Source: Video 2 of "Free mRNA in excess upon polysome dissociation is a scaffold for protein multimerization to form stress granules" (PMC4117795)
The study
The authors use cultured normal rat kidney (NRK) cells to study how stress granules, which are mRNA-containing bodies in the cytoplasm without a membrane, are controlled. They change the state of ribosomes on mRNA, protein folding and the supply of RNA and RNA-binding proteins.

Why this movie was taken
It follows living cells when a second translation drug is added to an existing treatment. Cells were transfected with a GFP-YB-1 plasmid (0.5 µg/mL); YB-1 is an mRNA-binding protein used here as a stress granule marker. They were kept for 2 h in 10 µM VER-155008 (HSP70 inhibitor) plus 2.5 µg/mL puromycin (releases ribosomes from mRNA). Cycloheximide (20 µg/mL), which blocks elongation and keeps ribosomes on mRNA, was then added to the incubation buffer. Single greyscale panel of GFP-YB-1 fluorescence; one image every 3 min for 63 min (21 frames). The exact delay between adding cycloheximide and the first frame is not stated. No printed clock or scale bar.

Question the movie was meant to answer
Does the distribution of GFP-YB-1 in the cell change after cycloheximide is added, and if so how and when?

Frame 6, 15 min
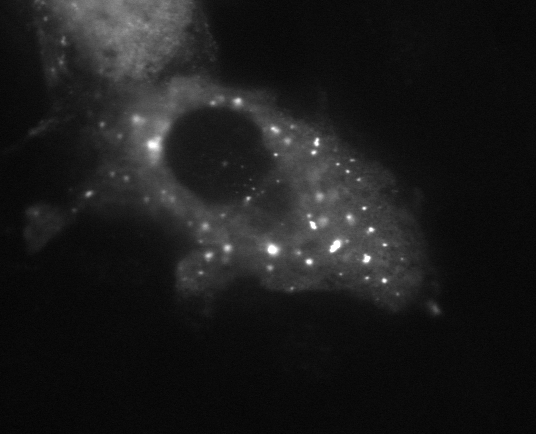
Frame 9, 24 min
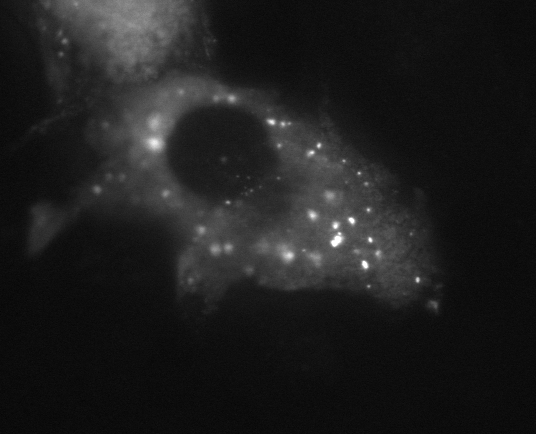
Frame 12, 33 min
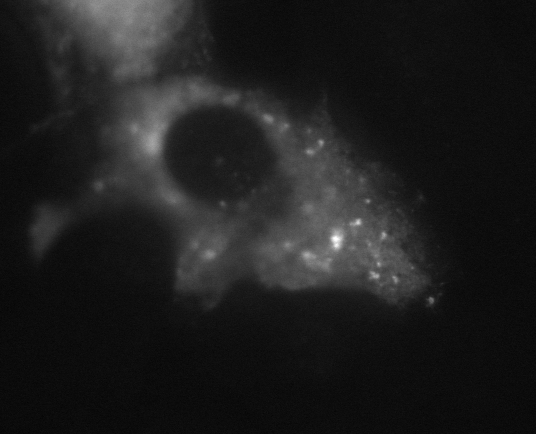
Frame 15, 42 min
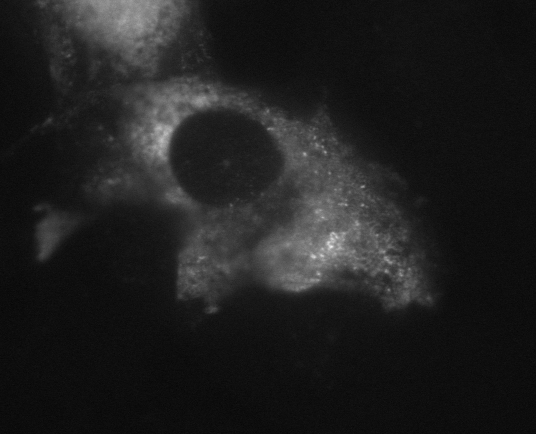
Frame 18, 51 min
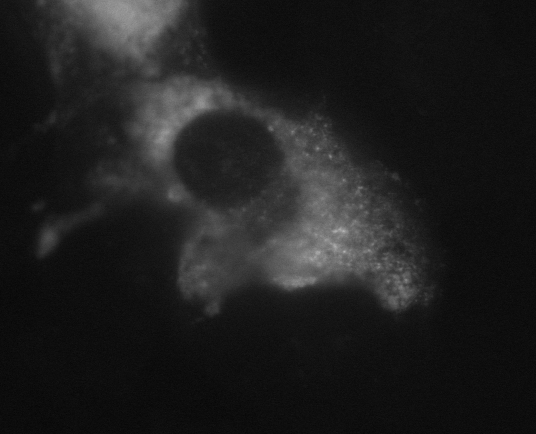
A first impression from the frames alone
Long slow phase followed by an abrupt, nearly cell-wide collapse. Seen: large granules stay bright and compact for about 30 min of recording, and then most lose their form within roughly 6 to 12 min, at widely separated places in the cell. A constant exchange of mRNA onto ribosomes could give a more gradual decline. Inference: this looks like crossing a saturation threshold, where the free mRNP concentration falls below what the condensates need. Slow reversal of puromycin action, a delayed signalling step or late drug entry could give the same delay. Defocus near 33 min makes the drop look steeper than it is, and the delay after drug addition is unknown.

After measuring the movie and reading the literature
Stress granules fade over twenty minutes after delay
In the one cell that could be measured, bright RNA-protein granules shrink only a little for about 18 minutes of recording after cycloheximide and then fade over about 20 minutes, but this delay is missing in two of five parts of the cell and its cause is untested.

What cannot be tested comes first. The threshold explanation needs ribosome loading over time and a cycloheximide dose series; the repeat needs a second treated cell. None exists here. The only other movie shows assembly, and the neighbouring cell is cut off and gives no clear collapse. Everything below is from one cell.

Stress granules are bodies of untranslated mRNA and protein. Here puromycin stripped ribosomes from mRNA while HSP70 was blocked, and cycloheximide was then added. The first reader saw about 30 min of stability and then an abrupt, nearly cell-wide collapse.

Granules are lost, and mostly late: 21 of 27 followed granules reach half their signal between 24 and 42 min. Whole-cell, focus-matched signal stays near 0.9 from 6 to 18 min and is down to about 0.15 by 42 min. A plateau followed by a ramp beats exponential decay in 24 of 24 filter settings when the first frame is left out, but in 18 of 24 when it is kept.

Several results speak against a sharp two-phase event. Two of five regions begin falling within 3-8 min, and none of the five falls in 12 min or less. Of 23 granules that reach 25%, 12 take longer than 12 min. Measures without a threshold fall from the start, and the printed no-threshold fits with frame 1 give no preference for a lag. Bright granule centres are clipped early, which hides early loss. My per-granule traces are scaled to 12-21 min, so they cannot prove a lag. Focus is worst at 30-33 min, but blur of that size removes only about a tenth of the signal.

The cause is untested. In a simple saturation model granule mass falls as soon as free mRNP falls, so a threshold does not by itself give a plateau (inference); the model fits are weak support. Drug entry, puromycin competition and slow re-loading remain open.

The source paper agrees with gradual loss: Figure 2B shows fewer, narrower granules at 40 min and none at 60 min, called "progressive dissociation", and Figure S3 shows granules at or near zero after 1 h of cycloheximide following MG132 plus puromycin. It proposes a critical mRNA concentration for assembly. Wheeler 2016 already reports that large granules disassemble within a narrow time window through smaller foci; breakup here was seen by eye. Only the timing under this drug combination, in one cell, is left as new.

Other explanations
1) Saturation threshold. Needs ribosome loading over time and a dose series; neither exists. In a simple lever-rule model granule mass falls as soon as free mRNP falls, so a threshold alone predicts an end point, not a plateau (inference). No-lag version AICc -85.5 against -114.9 with an added lag, but both fits collapsed to straight lines, so this is weak. About 10-15%. 2) Late drug entry or addition: fits any whole-cell delay; does not by itself explain region onsets from 3 to 25 min. About 30%, overlaps with the best explanation. 3) Measurement effects (clipping, fixed threshold, defocus) create the plateau and sharpen the fall. For: no preference in the printed no-threshold fits with frame 1; a check measures. Against: focus-matched ramp favoured in 24 of 24 settings from 3 min on. About 25-30% as the main cause of the plateau. 4) Delayed signalling: no data, about 10%. 5) Cell death or contraction: area falls about 7%, nucleus intact; unlikely.

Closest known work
Nearest opened: PMC5014549 (Wheeler 2016, passages opened): live imaging after arsenite washout; granules "start out as large complexes and disassemble within a narrow time window", large ones first breaking into smaller foci. Same: late, clustered loss and, by eye here, breakup. Differs: washout, GFP-G3BP1, no cycloheximide chase. Left as new: only the minute-scale timing under puromycin plus HSP70 inhibition, in one cell. PMC4117795 (source, opened): same experiment and critical-concentration idea. PMC8464072 (passages opened): YB-1 promotes disassembly during recovery, measured before and after 45 min, so the GFP-YB-1 reporter may affect timing. PMC9174786 (not opened, abstract): condensation above an interaction threshold. PMC7673037 (not opened, abstract): hypoxia granules typically dissolve by 15 min after hypoxia.

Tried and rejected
Top-hat and broad-smoothing measures were first set aside because of late texture; they also lack a clear plateau and are now reported as evidence against. Spot count rises after 36 min because of texture. First tracking lost or swapped many granules; a check replaced it but is biased toward a lag by its scaling. Rise in dilute cytoplasm (47 to 52 between 27 and 33 min) was not supported by fixed boxes, which disagree. Artificial clipping to 80 flattens the curve until 30 min. Neighbour cell tried as a second case: inconclusive. A check gave no output and was rerun as checks.

